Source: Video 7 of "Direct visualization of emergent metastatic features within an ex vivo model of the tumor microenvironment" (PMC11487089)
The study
The authors built the 3MIC, a small culture chamber open to fresh medium on one side only. A layer of "consumer" cells on its ceiling uses up nutrients and oxygen, so conditions range from well-nurtured near the opening to ischemic deep inside. Tumor spheroids in extracellular matrix (ECM) below are imaged along this gradient, alone or with other cells.

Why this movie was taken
It belongs to the co-culture experiments, in which macrophages were added to tumor spheroids. Magenta: spheroids of Lung KP cells (mouse lung adenocarcinoma, KRAS G12D, TP53 loss) expressing the membrane marker mCherry-CAAX. Green: mouse bone marrow-derived macrophages labeled with CMFDA, embedded in the ECM. Left panel: "Well-nurtured"; right panel: "Ischemia". Images every 30 min for about 72 h; the printed clock (read as h:min) runs from 01:30 to 72:30. Microscopy was spinning disk confocal with a 10x objective. The scale bar length is not stated for this movie.

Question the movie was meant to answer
How do tumor spheroids and macrophages behave and interact over three days, and does this differ between well-nurtured and ischemic regions?

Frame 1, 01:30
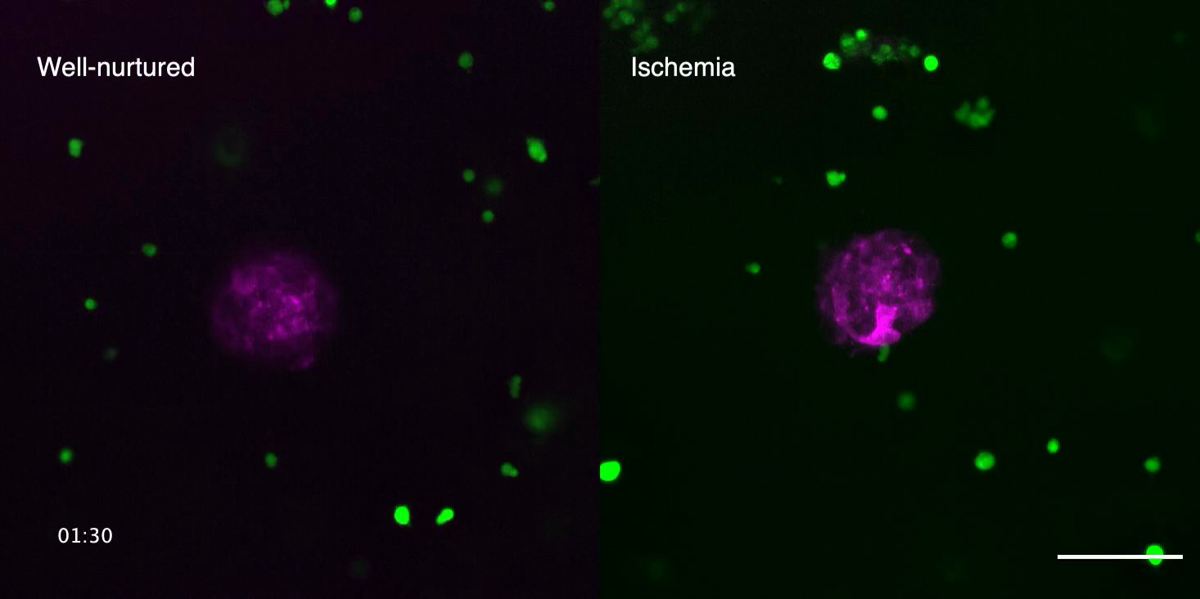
Two cell types share an ECM here. Lung KP cells, driven by KRAS G12D without p53, adhere to one another as a spheroid outlined by membrane-anchored mCherry-CAAX. Bone marrow-derived macrophages sit in the matrix around it, carrying CMFDA, a dye trapped in the cytoplasm that tracks cells but does not report their activation state and is diluted by division. Macrophages normally crawl through matrix, sense tumor-derived signals, and can engulf debris or help tumor cells detach and invade. The consumer cells overhead deplete oxygen and nutrients deep in the chamber, and in other tumor work such ischemia, with its hypoxia and acid build-up, favors invasion and alters macrophage behavior. The experiment asks whether the two populations meet, and whether the spheroid holds together, under each condition.

At 01:30 both spheroids are still compact, rounded and similar in size, with no tumor cells out in the matrix, although the ischemic margin already bears a short, faint process. Most macrophages are small, round and scattered, probably not yet spread after embedding. One in ischemia already lies against the spheroid's edge, near a patch of strongly mCherry-CAAX-positive tumor cells. Seeding is uneven: about five macrophages lie within roughly two thirds of a spheroid diameter of the ischemic spheroid but only one that close to the well-nurtured one, and ischemia also holds several clumps. More contact in ischemia later need not mean recruitment.

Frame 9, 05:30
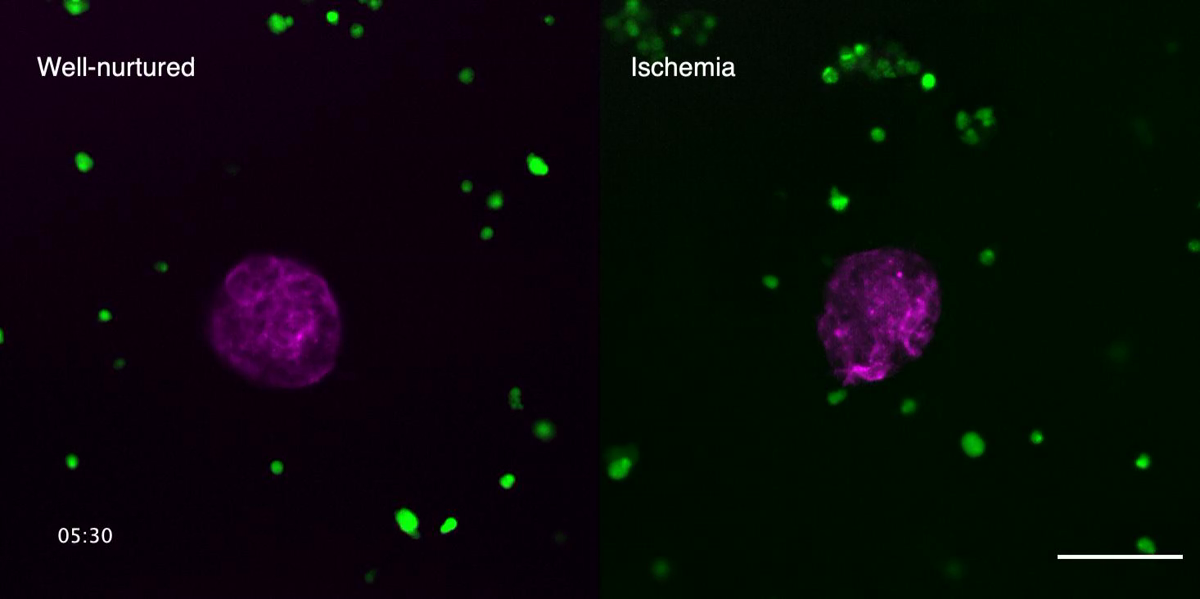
The ischemic spheroid is reworking its margin where the macrophage was touching it, while the well-nurtured one stays closed and rounded. The strongly mCherry-CAAX-positive tumor cells flatten from a wedge into a band at the rim by about 03:00, and the edge there becomes more ragged, sending out further short, thin processes beside the faint one present at the start. These look like exploratory protrusions, which can precede invasion, but no tumor cell has left. The adjacent macrophage slides along this edge, overlaps a process around 04:00, and by 05:30 sits just off it. Whether it provokes the protrusions or ischemia does so alone cannot be told from one event, and the first process was there before it moved.

The well-nurtured spheroid gains a smoother, sharper outline, perhaps from tighter cell packing, though a focus shift could also explain it. Macrophages elsewhere mostly stay rounded and none reaches a spheroid, but once drift is allowed for, those in both regions sit a few percent nearer its center. One ischemic clump loosens into separate cells, and a few macrophages change shape, so they are motile. The opposite CMFDA jumps near 04:00 are probably imaging changes, not biology.

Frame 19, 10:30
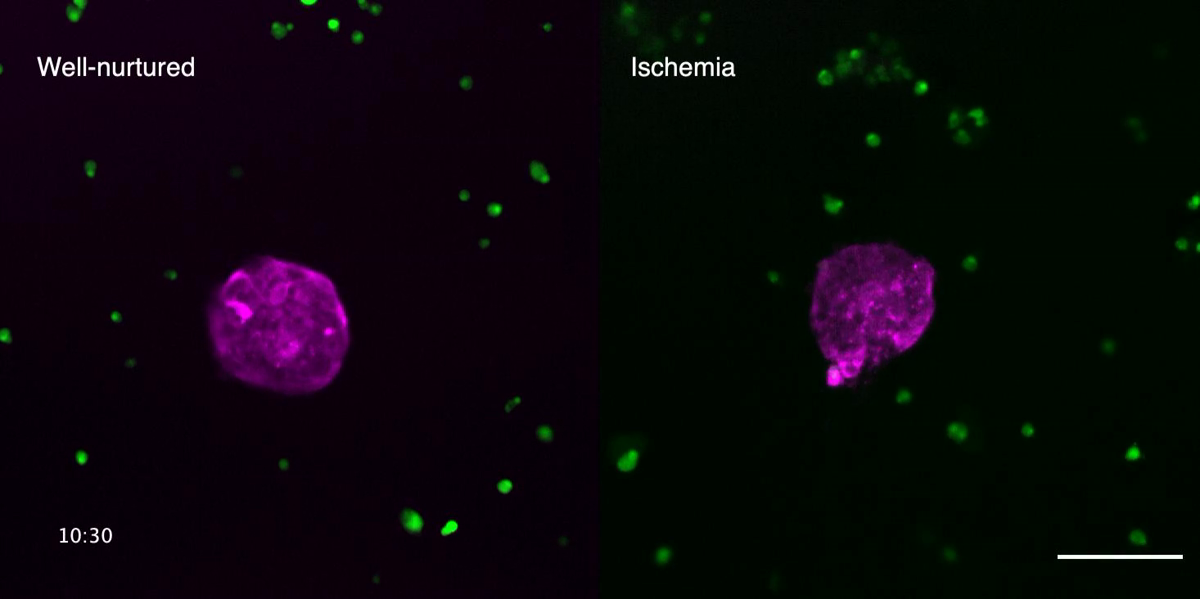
The ischemic spheroid is pushing its reworked margin outward and taking a macrophage in with it. The ragged edge gathers into a blunt bud, and by 10:30 small, rounded, mCherry-CAAX-outlined cells are visible in it, still attached. This looks more like a few cells advancing together than single-cell escape, although local extrusion of stressed cells could look similar. A faint fringe of fine membrane also spreads from the rim beside the bud.

The macrophage that had moved just off the edge elongates back toward it by 06:30, touches the tip by 07:00 and overlaps it at 08:00–09:00. At 10:30 its CMFDA is still a compact spot, now inside the bud and ringed by tumor membrane. It may have slipped under or between tumor cells; nothing here establishes engulfment by either cell. Its renewed approach hints at local attraction, while other macrophages shift only slightly inward, much as their neighbors do.

Both spheroids enlarge by about a tenth. The well-nurtured one stays smooth-edged, consistent with cohesive growth, with brighter membrane signal inside. CMFDA fades in many macrophages, probably through bleaching or dye loss.

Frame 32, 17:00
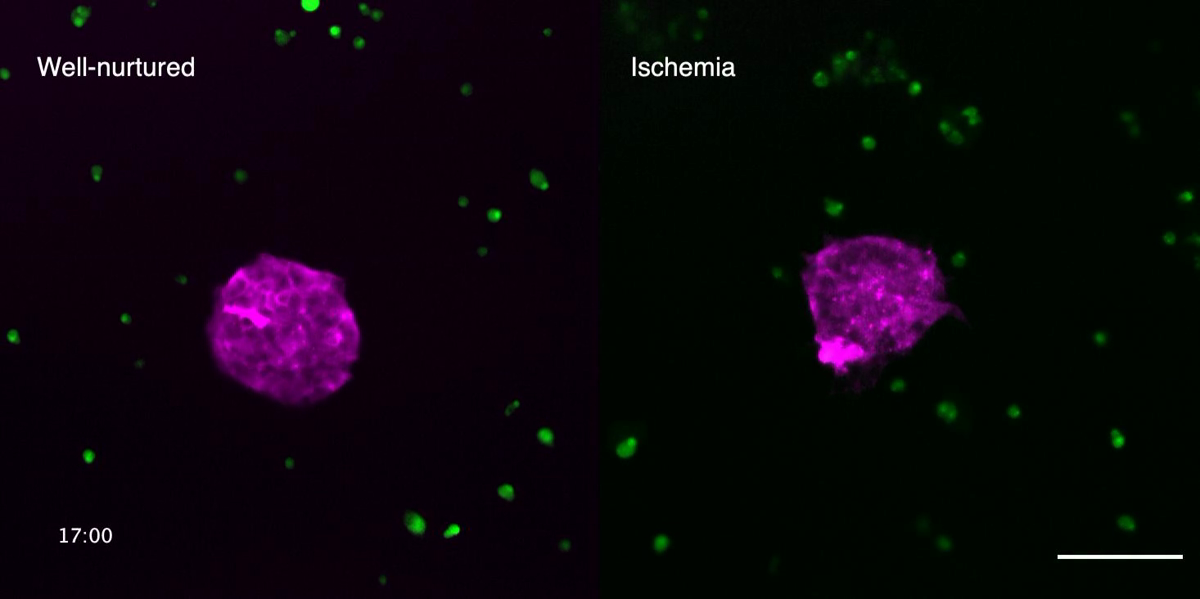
The ischemic tumor cells open a second invasive site while continuing to probe at the first. Between 13:30 and 15:00 the flank sends a tapered mCherry-CAAX process into the matrix; it is still there at 17:00, with a broader base and still attached, so it may be a leader cell pulling outward. No labeled macrophage touches it, so contact is not needed for every protrusion. The bright cells of the old bud pack back into a mass at the rim, but the faint fringe beside them grows, carries a long, thin process from about 12:30 to 15:00, and then gathers into a dim lobe. The macrophage inside the bright mass is still detectable at 17:00, though its CMFDA fades faster than in free macrophages, so it may be sinking deeper or losing dye.

Many macrophages shift slightly inward from several sides, in both conditions and often in step with their neighbors. Tumor cells pulling on the ECM could carry them passively along with some drift, so this is weak evidence for recruitment.

Both spheroids widen, by about an eighth in area, consistent with growth. The well-nurtured one reveals more cell outlines, and its margin becomes slightly angular with tiny points, so it is no longer strictly smooth but remains cohesive.

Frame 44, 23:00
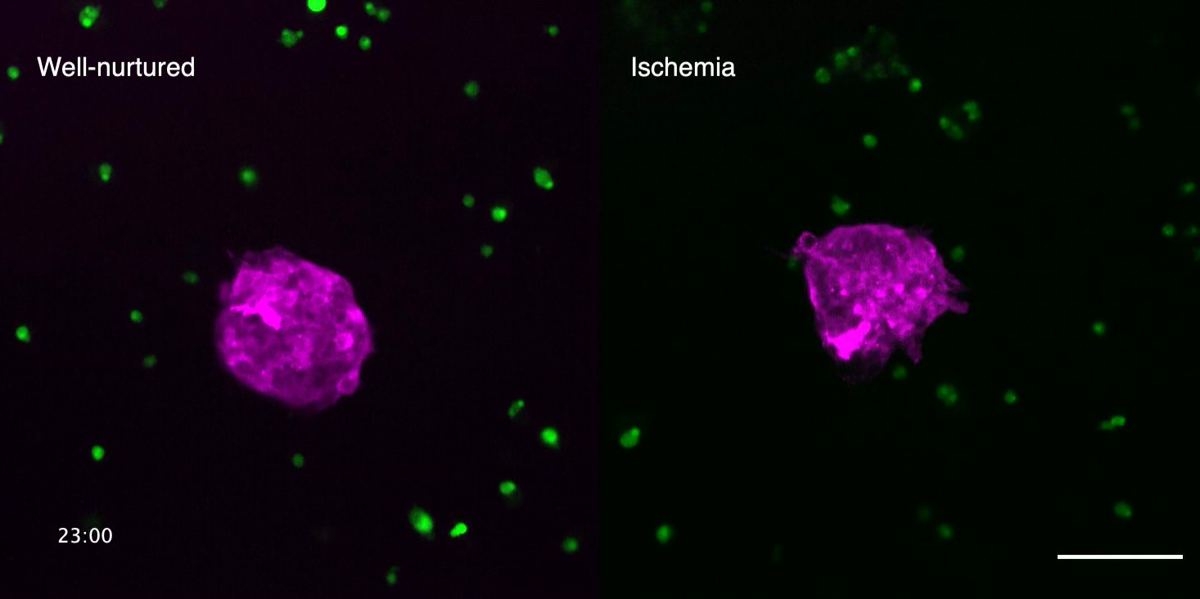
The ischemic tumor cells probe the matrix, then partly retract at the flank while starting a new process at the opposite corner. The flank process stretches into a fine filament by 18:00–19:00, a neighbor joins it, and by 23:00 both are short and thick. Cytoplasm may have followed them outward, or they may have lost grip; either way, the leader cell I proposed has not led an advance. A third spike persists along the lower flank from 18:00, beside the dim lobe.

At the opposite corner, a hollow mCherry-CAAX ring appears by 20:00 and enlarges, still attached. It may be a rounded cell leaving the mass or a large bleb. A nearby macrophage closes in just beside it, moving farther than its neighbors, and overlaps tumor membrane by about 21:30. From 22:00 a thin tumor process runs past that macrophage into the matrix and lengthens by 23:00. Local attraction or guidance is possible, but both cells were already changing, so cause is unclear. The macrophage within the old bright mass has faded from view.

In the well-nurtured region, macrophages and spheroid shift together in one direction, so drift explains most of the motion there. Its margin now sends out fine processes, so protrusion is not exclusive to ischemia.

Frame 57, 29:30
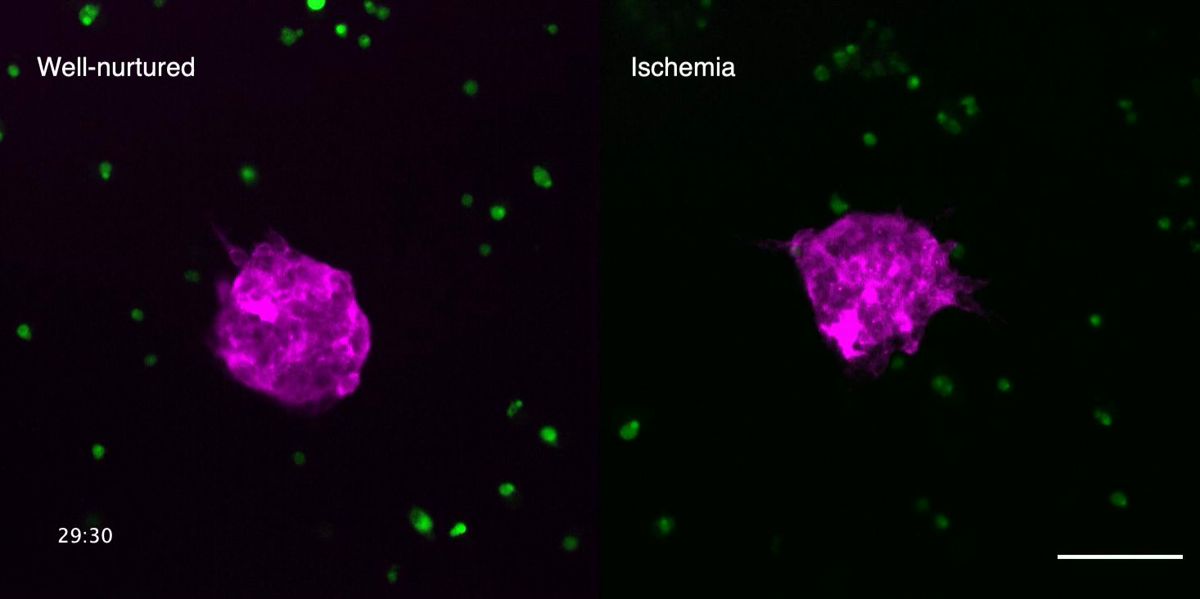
The ischemic tumor cells resume reaching into the matrix from several points, but none detaches. At the flank, the shortened processes send out fine filaments again by 24:00–25:00, and by 29:30 several share a broadened base. Extension and retraction there are therefore cycles of probing, probably actin-driven and dependent on grip on the ECM.

At the opposite corner, the ring-shaped structure does not leave: it settles into a rounded cap on the margin. The process beside it, which began earlier, keeps lengthening into the matrix. The adjacent macrophage moves inward to its base, so that from about 25:00 its CMFDA overlaps the tumor edge. Contact is plausible, and the macrophage may be entering the mass, though whether it helps the process grow is unknown. The lower-flank spike instead shortens into a rounded knob.

The well-nurtured spheroid also lengthens processes, from 25:00 onward, but mainly in one sector, while the rest of its margin stays cohesive. Ischemia so far goes with more protrusive sites rather than being required for protrusion. Macrophages barely move in the well-nurtured region, and many ischemic ones shift slightly together, suggesting drift or matrix pulling rather than recruitment.

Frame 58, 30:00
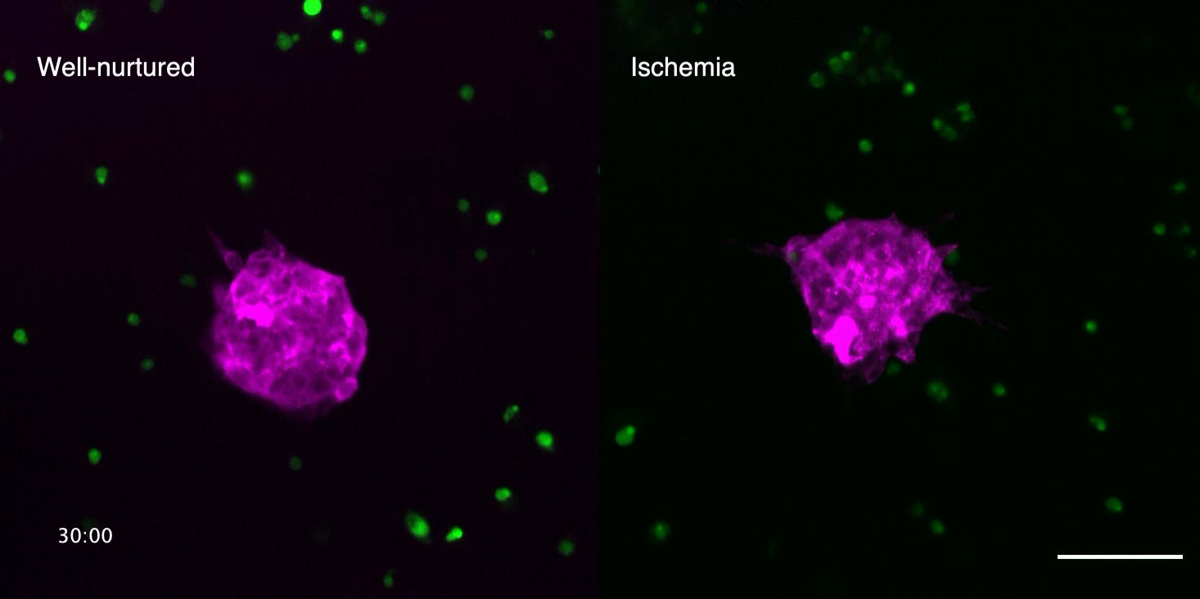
The ischemic tumor cells keep probing from the flank, where the changes are small but local. Next to a macrophage, a blunt mCherry-CAAX-outlined projection sharpens into a pointed spike, and the long filament below it reaches slightly farther into the matrix. Reshaping within half an hour fits actin-driven protrusion, and both structures stay joined to the spheroid, so this is still exploration rather than escape. The macrophage holds its place beside the spike, so the tumor cell is the one changing shape. Contact is possible, but the filament grows with no labeled macrophage touching it.

Spheroids and macrophages in both regions shift together by nearly the same amount in the same direction. This is field drift, and it shows no recruitment. The macrophage signal overlapping the opposite ischemic corner remains there, with that corner's process still extended.

The well-nurtured spheroid keeps its processes in one sector and otherwise remains cohesive.

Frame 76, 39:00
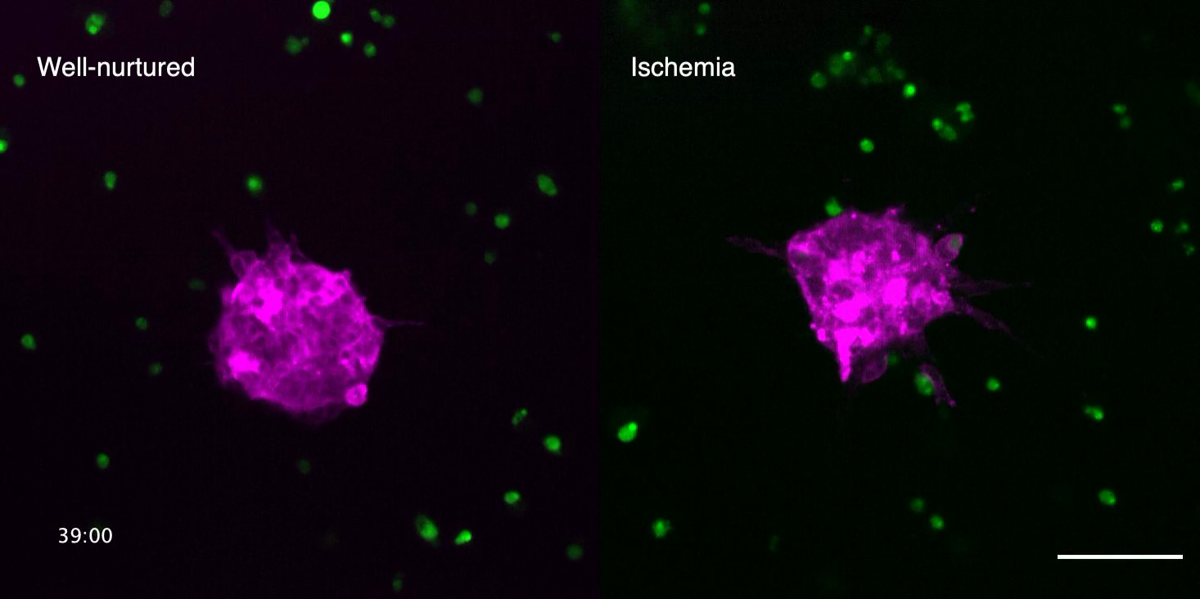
The ischemic tumor cells extend their protrusions deeper into the matrix, and macrophages are active beside two of them. Several flank filaments lengthen. The spike beside the flank macrophage widens into a teardrop-shaped, mCherry-CAAX-outlined lobe that CMFDA signal overlaps from 30:30. That macrophage is not passive: between 30:30 and 37:00 it shifts repeatedly from one side of the lobe to the other, stepping at least several times farther than distant macrophages, then settles over its tip. The tumor cell may be wrapping around it, or the two may lie at different depths; this does not establish engulfment. From the lower flank, another process emerges by 34:30, overlaps a macrophage at 36:00–37:30, reaches past it by 36:30, shortens, and extends past it again by 39:00. That macrophage ends little displaced, so the tumor cell makes most of this approach.

At the opposite corner the long process swells into a hollow, membrane-outlined spindle on a narrow neck from about 32:00, probably a cell body moving out along it. The macrophage at its base comes to lie inside the tumor outline as its CMFDA weakens. Beyond the upper flank, a fine filament gives way to tiny membrane specks, perhaps remnants of a retracted process; no whole cell has clearly escaped.

The well-nurtured tumor cells now probe outside the earlier sector: a flank spike appears at 33:00, retracts, then a longer filament appears there by 39:00. They do so without labeled macrophage contact, while a rounded rim cell bulges out but stays attached.

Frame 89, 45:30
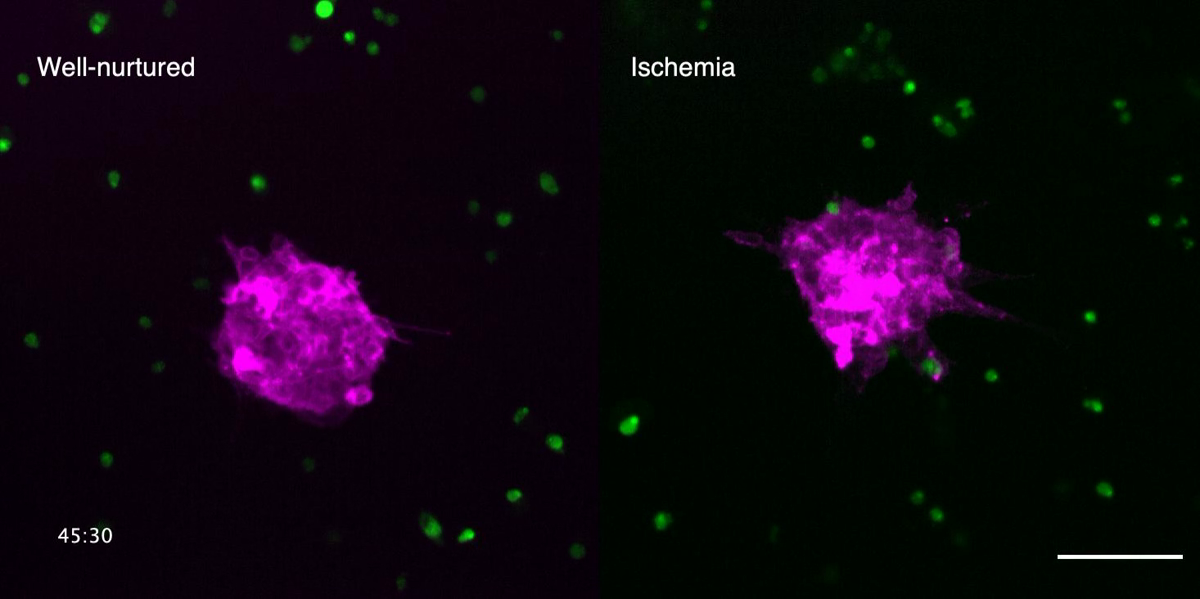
The ischemic tumor cells are now committing whole cell bodies to some of their protrusions. At the corner opposite the flank, the hollow, mCherry-CAAX-outlined spindle keeps its place on a narrow neck and becomes longer and better defined. A cell is probably squeezing outward along its own track, the strongest sign of a leader cell so far, though it remains tethered. Along the upper margin, a short spike grows into a blunt, irregular bud.

Macrophage contacts last, but differ in outcome. The lower-flank process curls into a ring around its macrophage by 41:00, stretches past it again by 43:00–43:30, then rounds up beside it. Both partners move: that macrophage shifts back and forth in steps over ten times those of distant macrophages, yet ends less than two body widths away, so it stays close rather than wandering off. The teardrop lobe instead folds back into the rim with its CMFDA signal, and the upper margin spreads to overlap a macrophage that has made little net movement. The spheroid may be incorporating macrophages, but depth overlap remains possible.

The well-nurtured flank filament disappears by 42:30 and regrows longer by 45:30: repeated probing from a still-cohesive spheroid.

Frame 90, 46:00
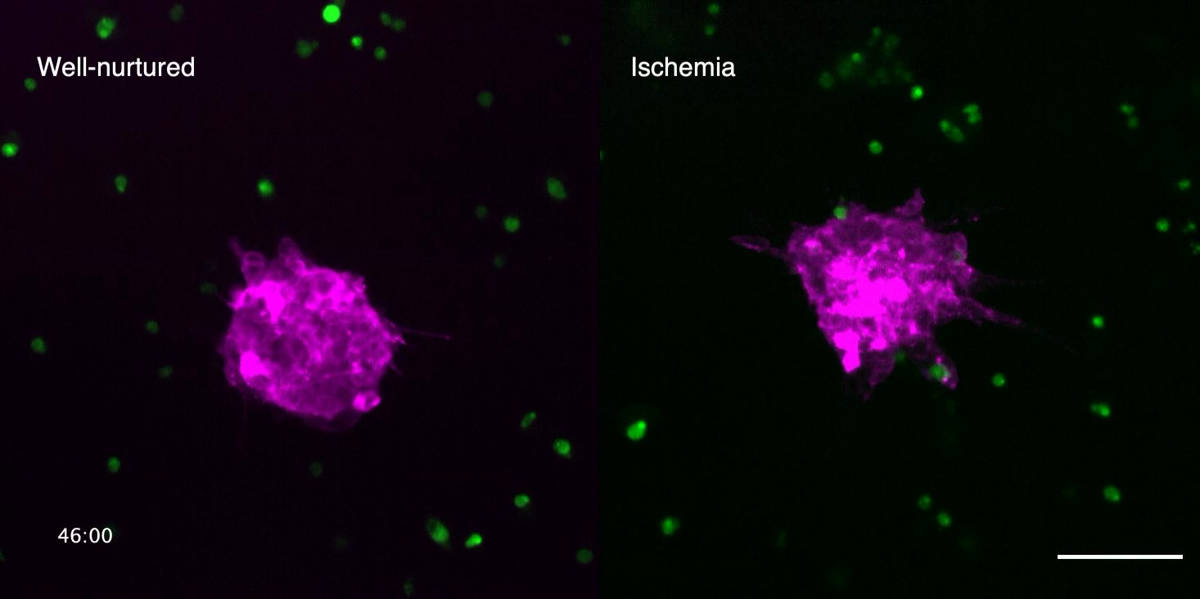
The ischemic tumor cell at the lower flank is pushing out again around its macrophage. The process that had just rounded up now forms a smooth, tapered, mCherry-CAAX-outlined lobe whose tip reaches slightly past the macrophage. The macrophage shifts only as far as its neighbors do in this half hour, so here the tumor cell is the one changing shape. Its earlier rounding was therefore a brief pause, and repeated extension against the same macrophage suggests a lasting contact, although a depth overlap could look the same.

The upper-margin bud and the hollow spindle at the opposite corner change little and stay attached, so neither cell has broken free.

Spheroids and macrophages in both regions shift together by a similar amount, so this is drift and gives no sign of recruitment. The well-nurtured flank filament is fainter and no longer advancing, but on the other side of that spheroid a short, very thin process has appeared and reaches the edge of a nearby macrophage. This is the first apparent tumor-macrophage contact there, and the macrophage has not moved toward it.

